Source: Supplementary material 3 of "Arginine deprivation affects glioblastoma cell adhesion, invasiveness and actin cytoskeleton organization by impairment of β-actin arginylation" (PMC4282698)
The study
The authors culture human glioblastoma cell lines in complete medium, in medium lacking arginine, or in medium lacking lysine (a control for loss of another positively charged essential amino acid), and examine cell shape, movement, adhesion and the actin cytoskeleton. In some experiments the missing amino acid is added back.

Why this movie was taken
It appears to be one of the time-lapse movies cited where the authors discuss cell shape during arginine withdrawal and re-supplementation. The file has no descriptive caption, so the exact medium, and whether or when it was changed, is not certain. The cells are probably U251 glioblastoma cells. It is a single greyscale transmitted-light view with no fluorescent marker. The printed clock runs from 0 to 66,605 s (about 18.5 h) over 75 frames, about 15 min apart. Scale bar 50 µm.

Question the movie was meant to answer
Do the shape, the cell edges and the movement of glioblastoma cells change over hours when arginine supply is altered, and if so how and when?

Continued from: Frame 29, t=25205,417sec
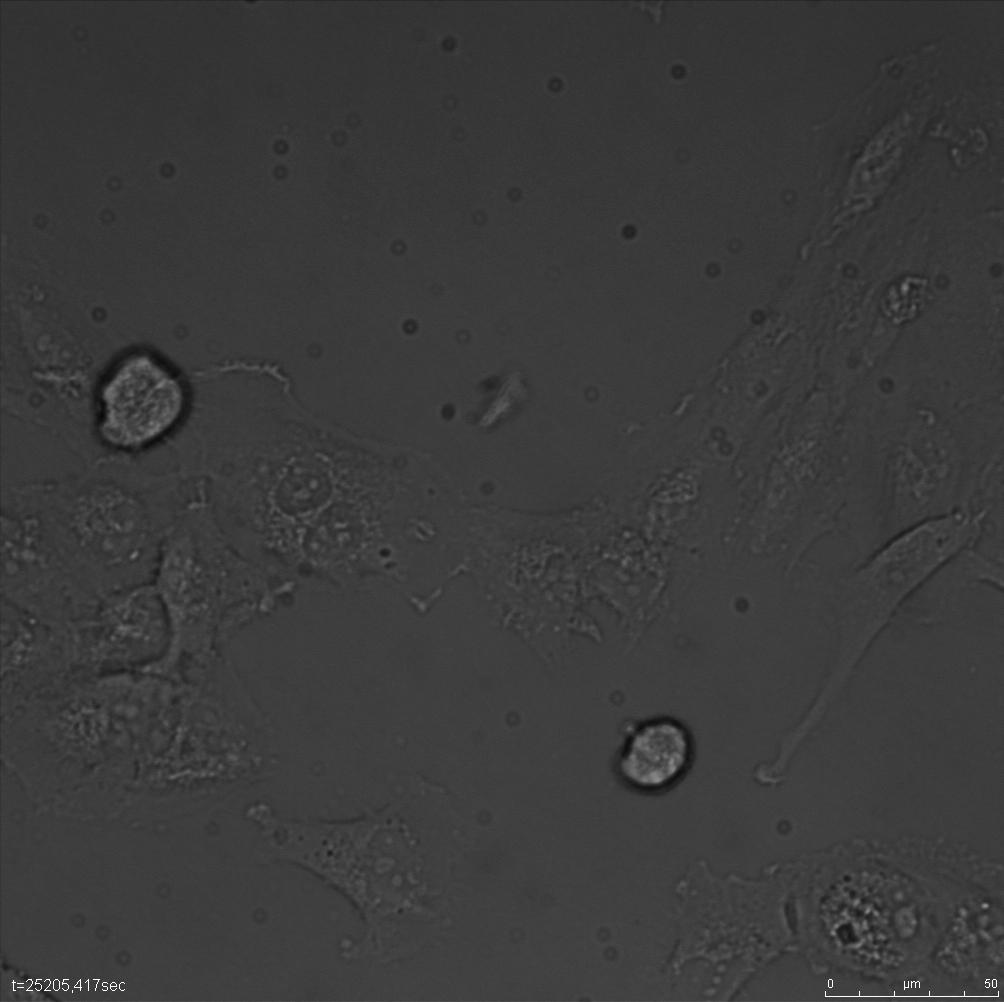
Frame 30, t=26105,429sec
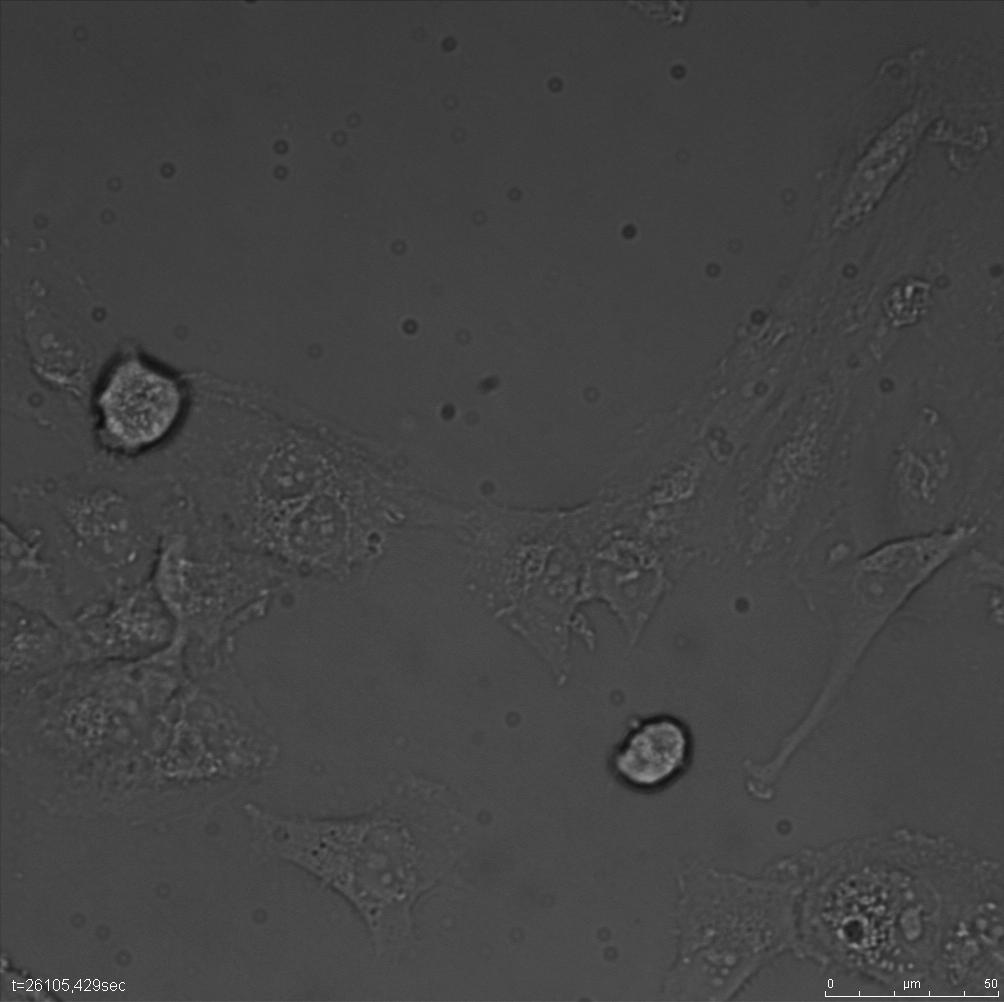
The fan cells have now lost their last ruffle and most of their free edge looks contractile rather than protrusive. The crescent beside the upper sphere is replaced by smooth, nearly straight strands, probably retraction fibres or tensed actin bundles, and the pointed process on the lower side is gone, so its remaining adhesion probably released. Their nuclei stay about 15-17 µm apart but shift together by roughly 5 µm toward the sphere, as if the two bodies were being pulled as a unit.

The cells to their right also draw in: their thin lower lamella becomes concave edges hung between sharp points, as expected when myosin tension pulls membrane between persistent adhesions. The spindle cell still protrudes, extending its process about 5 µm and widening its tip.

The upper sphere loses its lobes and turns angular, so the possible furrow noted earlier was more likely transient cortical deformation. The lower sphere stays compact after about 210 min. Retraction now involves more neighbours, but still not every cell, so an arginine effect remains unproven.

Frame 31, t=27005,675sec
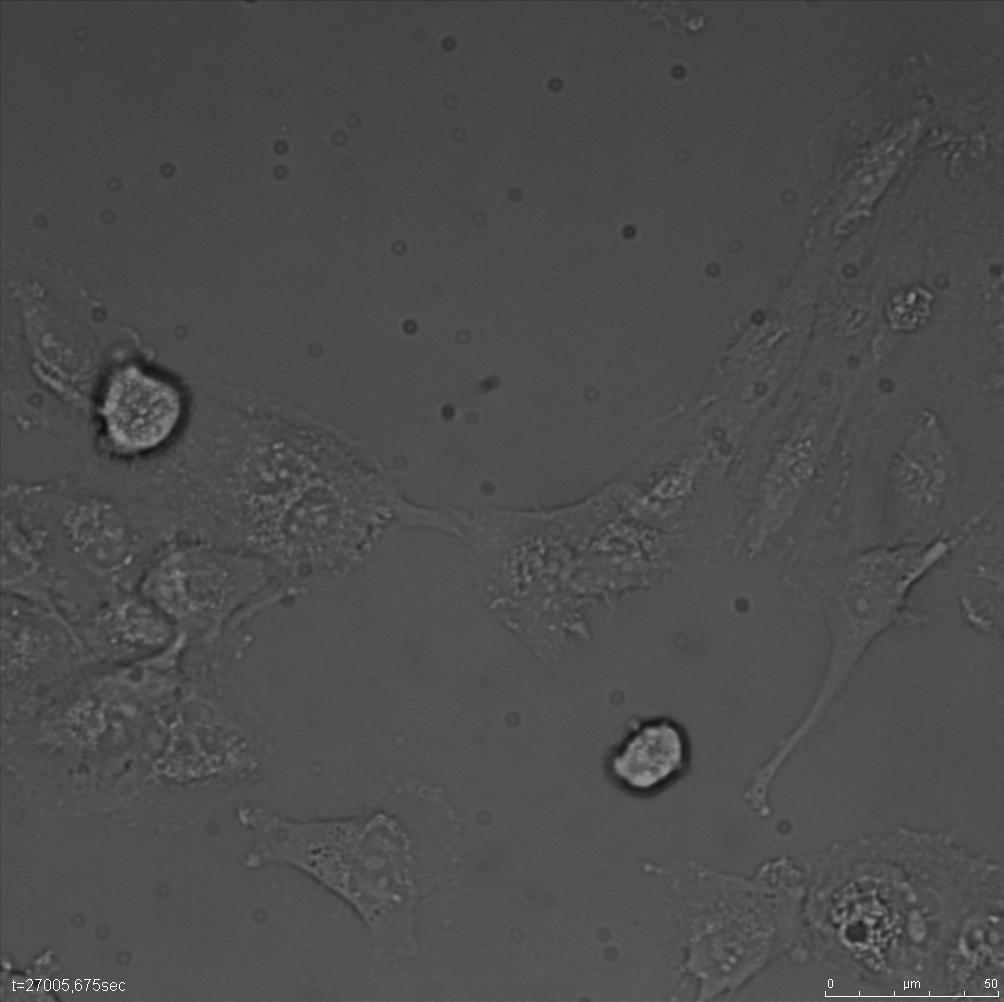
The two groups of cells are drawing apart while each packs together, so contraction still dominates where they join. The sheet linking the fan cells to their right neighbours thins into a narrow strand with concave sides, as expected if tension stretches a remaining contact or membrane tether. Those neighbours also lose the sharp points along their lower margin and gather into a shorter, ragged, granular mass; the last adhesions there have probably released.

The fan cells' straight strands beside the upper sphere give way to a thin, slightly convex edge, which could be renewed gentle spreading; no thick ruffle has returned, and their nuclei stay close.

Elsewhere protrusion continues: the spindle cell widens its body and advances its process tip about 4-5 µm, and the uppermost elongated cell shows a faint, broad lamella.

The upper sphere remains undivided after about 150 min and the lower after about 225 min, making normal mitosis less likely for both. These mixed responses still do not establish an arginine effect.

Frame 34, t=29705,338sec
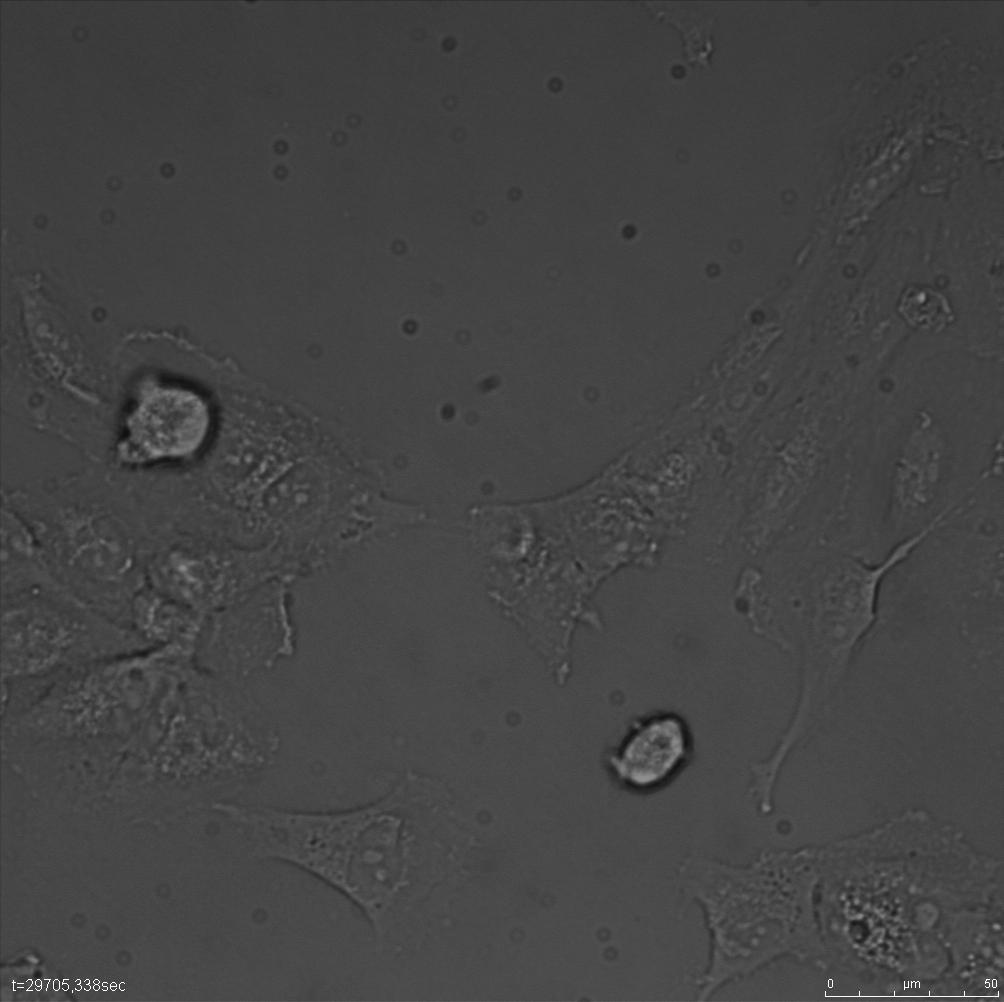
The fan cells are resuming directed protrusion as their link to the cells on their right gives way. That link is a hair-thin strand at 480 min and shows a gap of roughly 14 µm between tapered ends by 495 min, probably because tension broke the contact, although a finer tether could remain. Meanwhile a ruffled rim appears beyond the upper sphere by 480 min and broadens into a lamella. It probably belongs to a fan cell extending beneath or around the sphere, whose nuclei shift about 8 µm that way.

A cluster cell below them loses its folded process and builds a straight ruffled front on free substrate within about 15 min. The spindle cell adds a side lamella while its long process stalls, and the right-hand group extends a new pointed process. Protrusive capacity clearly persists, so the earlier retraction was not a lasting shared loss.

The upper sphere moves about 8 µm toward the fan nuclei. It puts out a small bright bleb at 480 min and has a lobe on the same side at 495 min, but stays undivided after 195 min. Prolonged arrest, injury or the start of apoptotic blebbing is plausible; the lower sphere barely changes.

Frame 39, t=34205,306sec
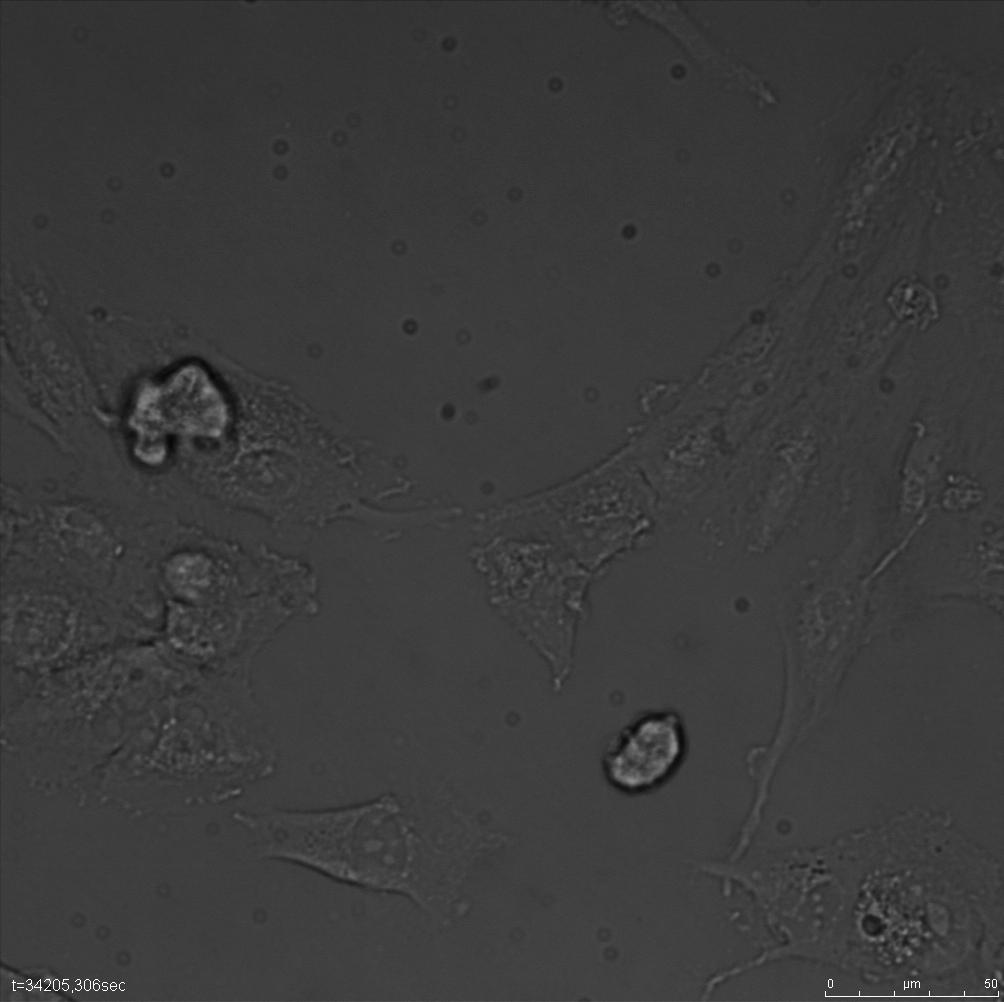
The cells are still building protrusions, now mainly as long, narrow processes that search across open gaps. The fan cells' torn link proves to be an active extension: it reaches toward the right-hand group, shortens by 525 min, then grows back to within a few micrometres by 570 min. The spindle cell's stalled process advances about 19 µm and meets the granule-rich cell's neighbour while its nucleus hardly moves. That neighbour withdraws its margin, leaving thin branches where adhesions probably persist. A cell entering at the top also extends a process.

The upper sphere's lobe enlarges and becomes distinct from about 525 min, joined by others. Unequal lobes after 270 min of rounding favour apoptotic blebbing or failed division over normal cytokinesis, though no fragment clearly separates. The lower sphere stays compact.

A cluster cell loses its straight ruffle but has a broad lamella again by 570 min, so lamellar protrusion is not lost, and an arginine effect remains unproven.

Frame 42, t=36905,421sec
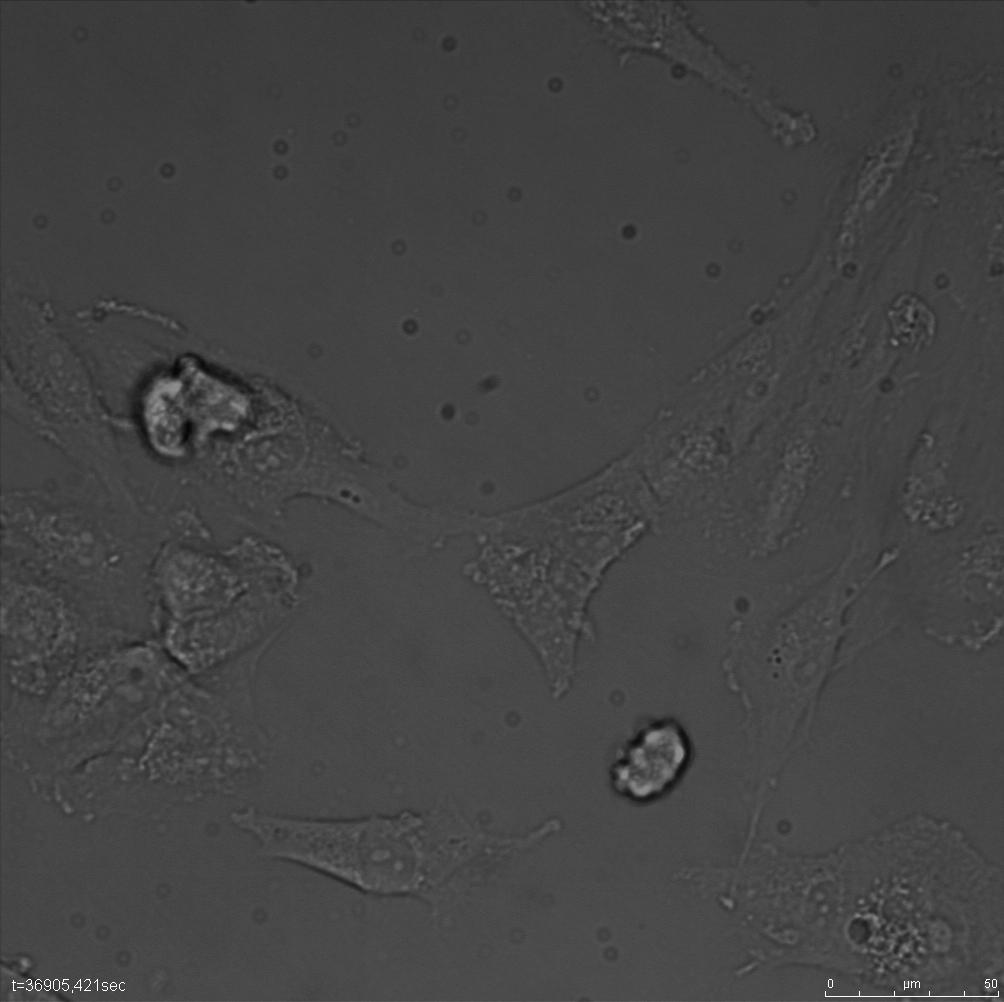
The cells are replacing searching processes with broader contacts. The fan cells' process now meets the right-hand group and widens into a smooth, concave-edged bridge by 615 min, as expected if new adhesions hold against tension. Two small vesicles appear near its base at 585 min, swell by 600 min and shrink by 615 min. They could be macropinosomes, which close from ruffles, though ordinary vacuoles fit too. The spindle cell reverses: its long process thins to a thread while its body broadens and gains a ruffled side lamella, probably redirecting actin assembly. The granule-rich cell's neighbour respreads over its earlier branches.

In the cluster, a domed cell becomes rounder until 600 min, then flattens beside a ruffled margin without dividing, so rounding there is reversible. The cell below it narrows its lamella into a pointed process.

The upper sphere's small lobe becomes a large one beyond a deep cleft. Late or failed cytokinesis regains some weight, but blebbing remains possible. The lower sphere grows knobbly, suggesting cortical blebbing. These opposed changes still do not reveal a shared arginine effect.

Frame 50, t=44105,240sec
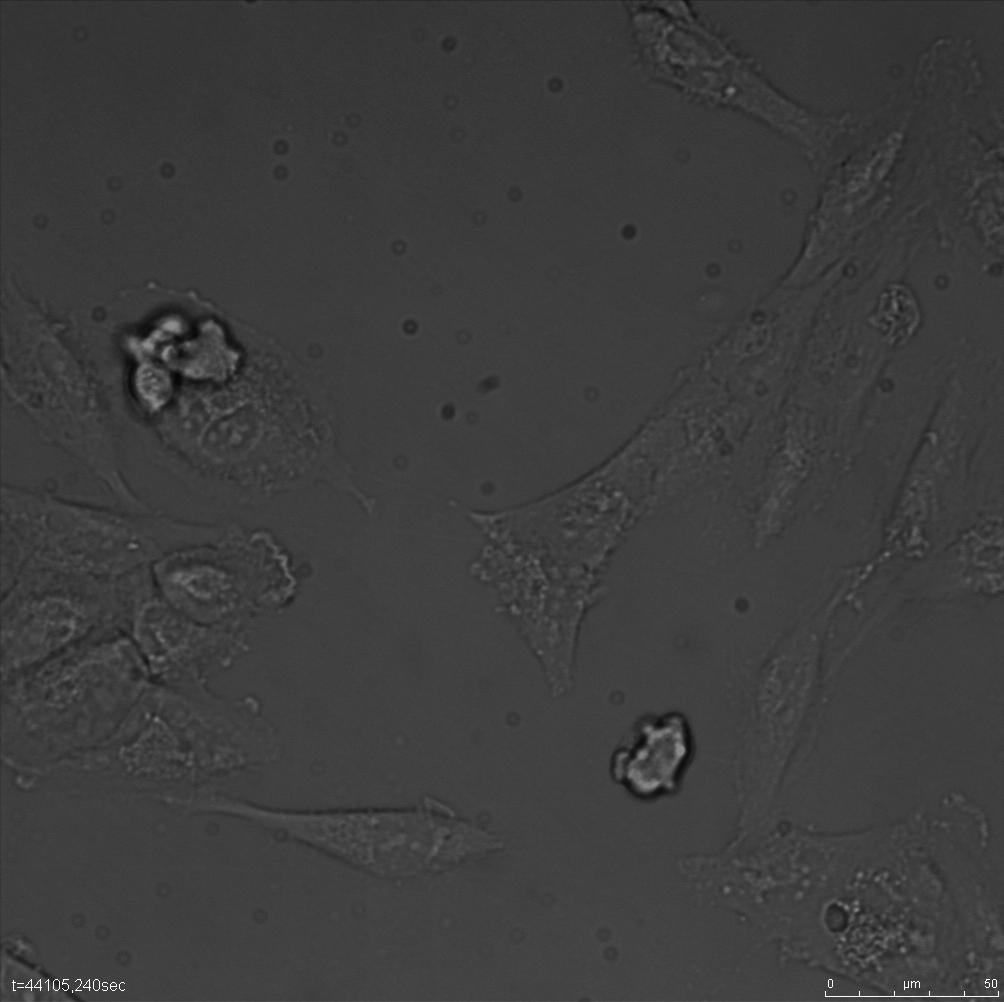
The fan cells lose their bridge to the right-hand group, so that contact failed under tension despite having widened. It thins to a thread by 630 min and is broken by 690 min, and by 735 min the gap is about 24 µm. The fan cells still ruffle along both free margins at 660-690 min, then flatten into a smoother oval with a short tail, perhaps because the released tension lets them respread.

The spindle cell shows a complete contraction cycle: its body gathers into a teardrop by 660-675 min, then re-elongates and touches the granule-rich cell's neighbour again by 735 min. The cell entering at the top crawls further in and joins the elongated cell beside it, while a cluster cell raises a fresh ruffled front.

The upper sphere splits into at least three unequal lobes, and the lower one buds small knobs. Apoptotic blebbing now looks more likely than the late or failed cytokinesis I reconsidered earlier, though no marker confirms it. Motility persists in the survivors, so no shared arginine effect is evident.

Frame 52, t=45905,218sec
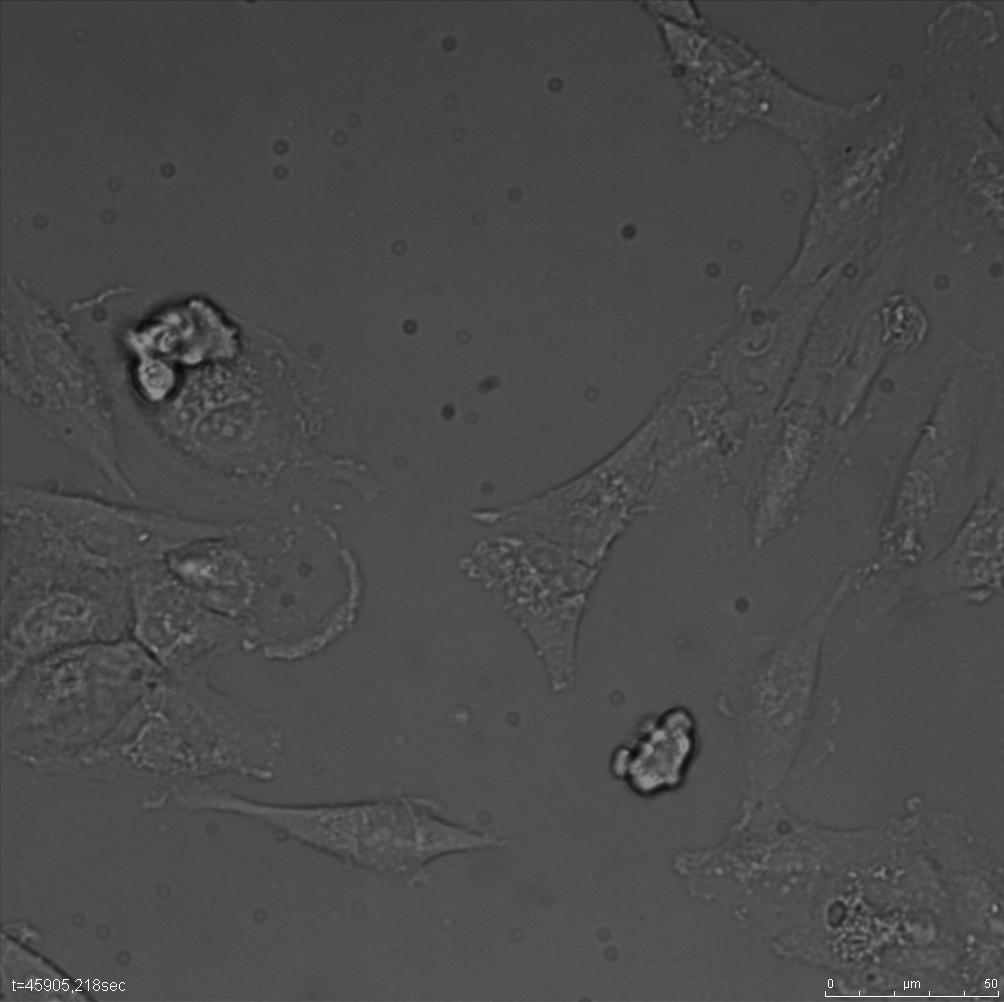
A cluster cell is making the strongest directed protrusion of the interval, turning its small ruffled front into a broad fan-shaped lamella on open substrate. The edge advances about 11 µm by 750 min and another 8 µm by 765 min, and the ruffled crescent smooths and thickens while the nucleus barely moves. Actin assembly is therefore probably outrunning retraction at this front, without yet pulling the body forward.

The fan cells' short tail is an exploratory process, not just a trailing remnant: it lengthens to a small spatulate tip by 750 min, then blurs into a wider, fringed lamella. The spindle cell puts ruffles out on both flanks while keeping its contact, and the top cell bulges a granular lobe into free space. The tapered cell below the cluster instead gains a concave edge and a sharp point, suggesting local contraction.

The upper rounded cell's lobes crowd together again and the lower one's bud enlarges, consistent with continued blebbing, though no marker shows that either is dying. Vigorous lamellae this late give no sign of a lasting, shared loss of protrusion.

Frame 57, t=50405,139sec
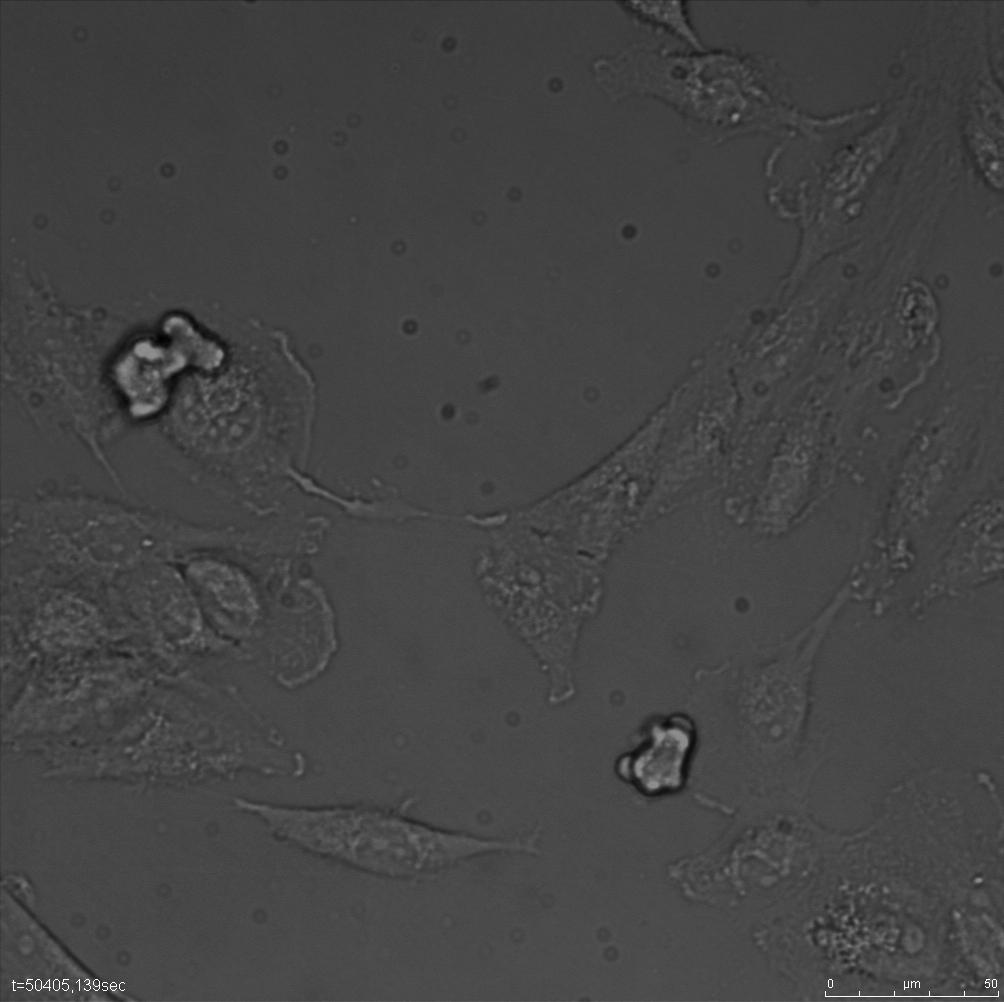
The cells are repeating rapid cycles of spreading and collapse, and the fan-cell region has rebuilt a bridge to the right-hand group. Its exploratory process crosses a roughly 30 µm gap and meets that group by 825 min, then tightens into a ridged strand by 840 min, probably under contractile tension. Meanwhile a ruffled lamella spreads beside it, so actin assembly supports two protrusions at once.

The large cluster lamella collapses by 780 min, leaving a dense fold, then regrows from a small lobe after 810 min, so its adhesions probably failed to hold the wide front. Below it, the tapered cell completes a crawling step: its tail shortens about 25 µm while its opposite tip advances about 10 µm, probably through rear adhesion release. The top cell also narrows its connection to the elongated cell and opens a lamella away from it.

The upper rounded cell's lobes rearrange; the lower changes little. Continued regrowth still shows no lasting, shared protrusion defect.

